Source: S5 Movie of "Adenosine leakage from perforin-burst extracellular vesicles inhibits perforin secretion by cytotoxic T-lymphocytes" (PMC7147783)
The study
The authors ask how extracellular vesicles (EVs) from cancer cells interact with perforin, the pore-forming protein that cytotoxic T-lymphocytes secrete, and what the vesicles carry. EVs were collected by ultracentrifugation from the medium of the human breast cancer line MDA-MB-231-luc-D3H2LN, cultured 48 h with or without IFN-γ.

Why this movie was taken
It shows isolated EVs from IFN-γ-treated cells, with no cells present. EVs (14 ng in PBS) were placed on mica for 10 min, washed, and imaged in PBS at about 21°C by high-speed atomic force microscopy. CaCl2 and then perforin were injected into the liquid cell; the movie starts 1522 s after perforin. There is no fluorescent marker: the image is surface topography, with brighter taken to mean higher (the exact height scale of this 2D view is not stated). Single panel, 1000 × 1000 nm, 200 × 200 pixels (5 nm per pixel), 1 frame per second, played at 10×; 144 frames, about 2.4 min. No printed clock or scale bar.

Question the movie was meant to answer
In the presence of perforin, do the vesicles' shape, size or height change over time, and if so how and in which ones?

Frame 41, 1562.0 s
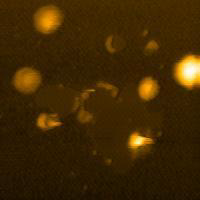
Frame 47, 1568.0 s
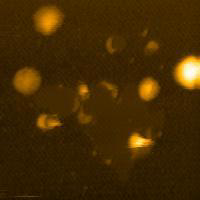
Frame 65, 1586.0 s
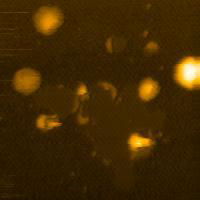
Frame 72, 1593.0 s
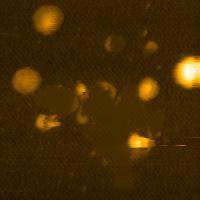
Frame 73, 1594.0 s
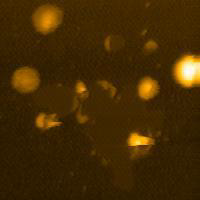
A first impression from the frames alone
A vesicle the authors' 3D version shows as a burst may be releasing or losing a discrete body: an off-centre lump becomes visible as the dome sags, then moves about 400 nm in one scan. Seen: the round dome steps down at about 1559-1565 s and then shows an off-centre high part on a broad shoulder for about 95 s. At 1662 s (frame 141) the high part is gone, an even low cap of similar footprint remains, and an oval about 110 by 75 nm appears near the crescent. Both changes begin at the same scan line, and the notes put the volumes at roughly equal. Inference: a smaller vesicle or cargo body lay inside or on the dome, was revealed as the outer membrane slackened, and was dislodged by the tip. If it came from inside, the outer sac must have opened yet kept its cap, so this would be cargo release and not ordinary bursting. Nested vesicles are known in EV preparations, so the structure is plausible. A stacked vesicle knocked off the outside is the simpler reading.

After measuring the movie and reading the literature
"Burst" vesicle actually loses a body, keeps cap
In one event, the vesicle that the paper counts as bursting in this movie loses a roughly 26-nm-high lump, which lands about 410 nm to the side within about one scan line while a low cap stays in place; the microscope tip most likely moved it, and whether the lump lay inside or on the vesicle cannot be told.

What could not be tested comes first: there are no raw trace/retrace lines, no low-force repeat, no tip correction and no no-perforin version of this field. This is one event, in 1 of about 9 objects, and it was not found again in 4 other movies.

The upper-left vesicle is the one the authors present as shrinking and then bursting at 0:14. Until frame 37 it is a plain dome, 38-39 nm high, also in the overlapping S4 movie. In frame 38 it steps down, starting near scan line 26 with a spike. Over the next 100 s it sags to about 30 nm and an off-centre lump stands on a broad shoulder.

Frame 141 is split. Below line 27 the old flank is still there and no oval exists; above it there is a low cap and a new oval 412 nm to the right, with a dark undershoot at the line. The transfer took about one scan line, almost exactly along the fast-scan direction. Faint debris appeared on the path, and neighbours did not change. The oval is 26 nm high and holds 77-80% of the lost volume; the rest is unaccounted for. I infer, at about 88%, that the tip dislodged a body.

What remains is not like the bursts seen in S2, S3 and S5, which leave thin floors with torn edges. A cap of about 11 nm without a resolved hole persists. That is compatible with a collapsed closed sac, but does not prove one.

Inside or outside is open. A rigid stack matches the early peak (38.4 against 37.9 nm) but not its width, and fails the late peak (39.5 against 30.4). The distant shoulder fell about 3 nm when the body left, though baseline and tip broadening may contribute; the envelope-area surplus of 12-22% is mildly against scission. A soft stack, a nested vesicle and a torn-off piece all survive; I lean slightly to the first.

Perforin's role is untested. In the no-perforin control one of three vesicles lost 41% of its height, and the authors admit AFM settings could destroy EVs.

The paper's S2B panel shows the oval unmarked, outside the 3D crop. The nearest opened paper shows nested vesicles and a broken one releasing smaller ones by cryo-EM. The useful result is a correction for this one vesicle: its "burst" is better described as probable tip-driven loss of a body from a deflating vesicle.

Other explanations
1. Ordinary perforin burst, as the authors label it: <10% for frame 141. For: the vesicle did deflate beforehand. Against: bursts seen in S2, S3 and S5 leave a thin floor with torn rims; here a low cap with no resolved hole remains.

2. A passing free vesicle landed at that moment: <3%. It does not explain the same-line drop, the approximate volume match or the trail.

3. Enclosed (nested) vesicle pulled out: ~27%. For: the rounded dome hid the lump until it deflated; the shoulder 60-75 nm out fell 3.0 nm where the free body extends only 0.6 nm; cap thickness fits two stacked membranes. Against: no opening seen in the cap; the 75-90 nm ring also fell 1.8 nm, so part of the shoulder drop may be baseline or tip broadening; 1 event only.

4. Stacked or wrapped vesicle: ~50%. For: simplest, needs no opening; peak height in frames 25-36 fits. Against: a rigid stack fails on width early and on height late; a soft one could fit but was not modelled.

5. Tip-driven scission: ~23%. For: needs no second vesicle. Against, weakly: outer-envelope area (base included, 5-nm threshold) was 35.8k nm2 before and 29.3k + 13.3k = 42.6k after, a 19% surplus (12% at 7 nm, 22% at 3 nm). Tip broadening is counted twice and folds are invisible.

6. Perforin leakage for the earlier sag: cannot be separated from tip load or Ca2+. In the no-perforin control S1 one of three vesicles fell 41% (74.7 to 44.1 display units, x0.7 for nm) while its area grew; the other two fell about 21% and 12%.

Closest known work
NEAREST: PMC6991974 (opened). Cryo-EM of cerebrospinal-fluid EVs: double and multilayer vesicles, double membranes ~11.7 nm wide, and one large broken vesicle with smaller intact vesicles released from it; says layered forms may be centrifugation artefacts. Same kind of structure; static images and another source. Left as new here: one live AFM record of a body leaving a capped vesicle, with its inside/outside position unknown.

PMC7147783 (opened): same event, reported as shrinkage then burst; displaced oval and persistent cap not described.

PMC3045926 (opened): model of nanoparticle manipulation by AFM-tip collision; rigid particles. It predicts that with dense scan lines particles drift perpendicular to the fast axis, unlike this single drag along it, so it supports tip displacement in general but not this direction.

PMC7822188 (opened): tip-caused deformation of plasma EVs; no transfer seen in passages read.
PMC9769862 (opened): high-speed AFM of bacterial vesicles on cells; no extraction in passages read.
PMC2797607 (opened): AFM of dried saliva exosomes; no dislodged body in passages read.
PMC9895808, PMC10464313 (not opened): multilayered EVs are known.

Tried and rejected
Chance landing, display rescaling and a flat membrane scrap. Rigid additive stack (fits peak height early only). The "cap away from body" residual in a check used a mask that covered other objects and was discarded; ring analysis in a check replaces it. Membrane-area balance is suggestive only. The sudden-body detector is weak in drifting movies. The large vesicle that bursts at frames 3-12 also has a high core on a shoulder and leaves a tall remnant, but it tears progressively and leaves a thin patch, so it was not counted as a repeat.

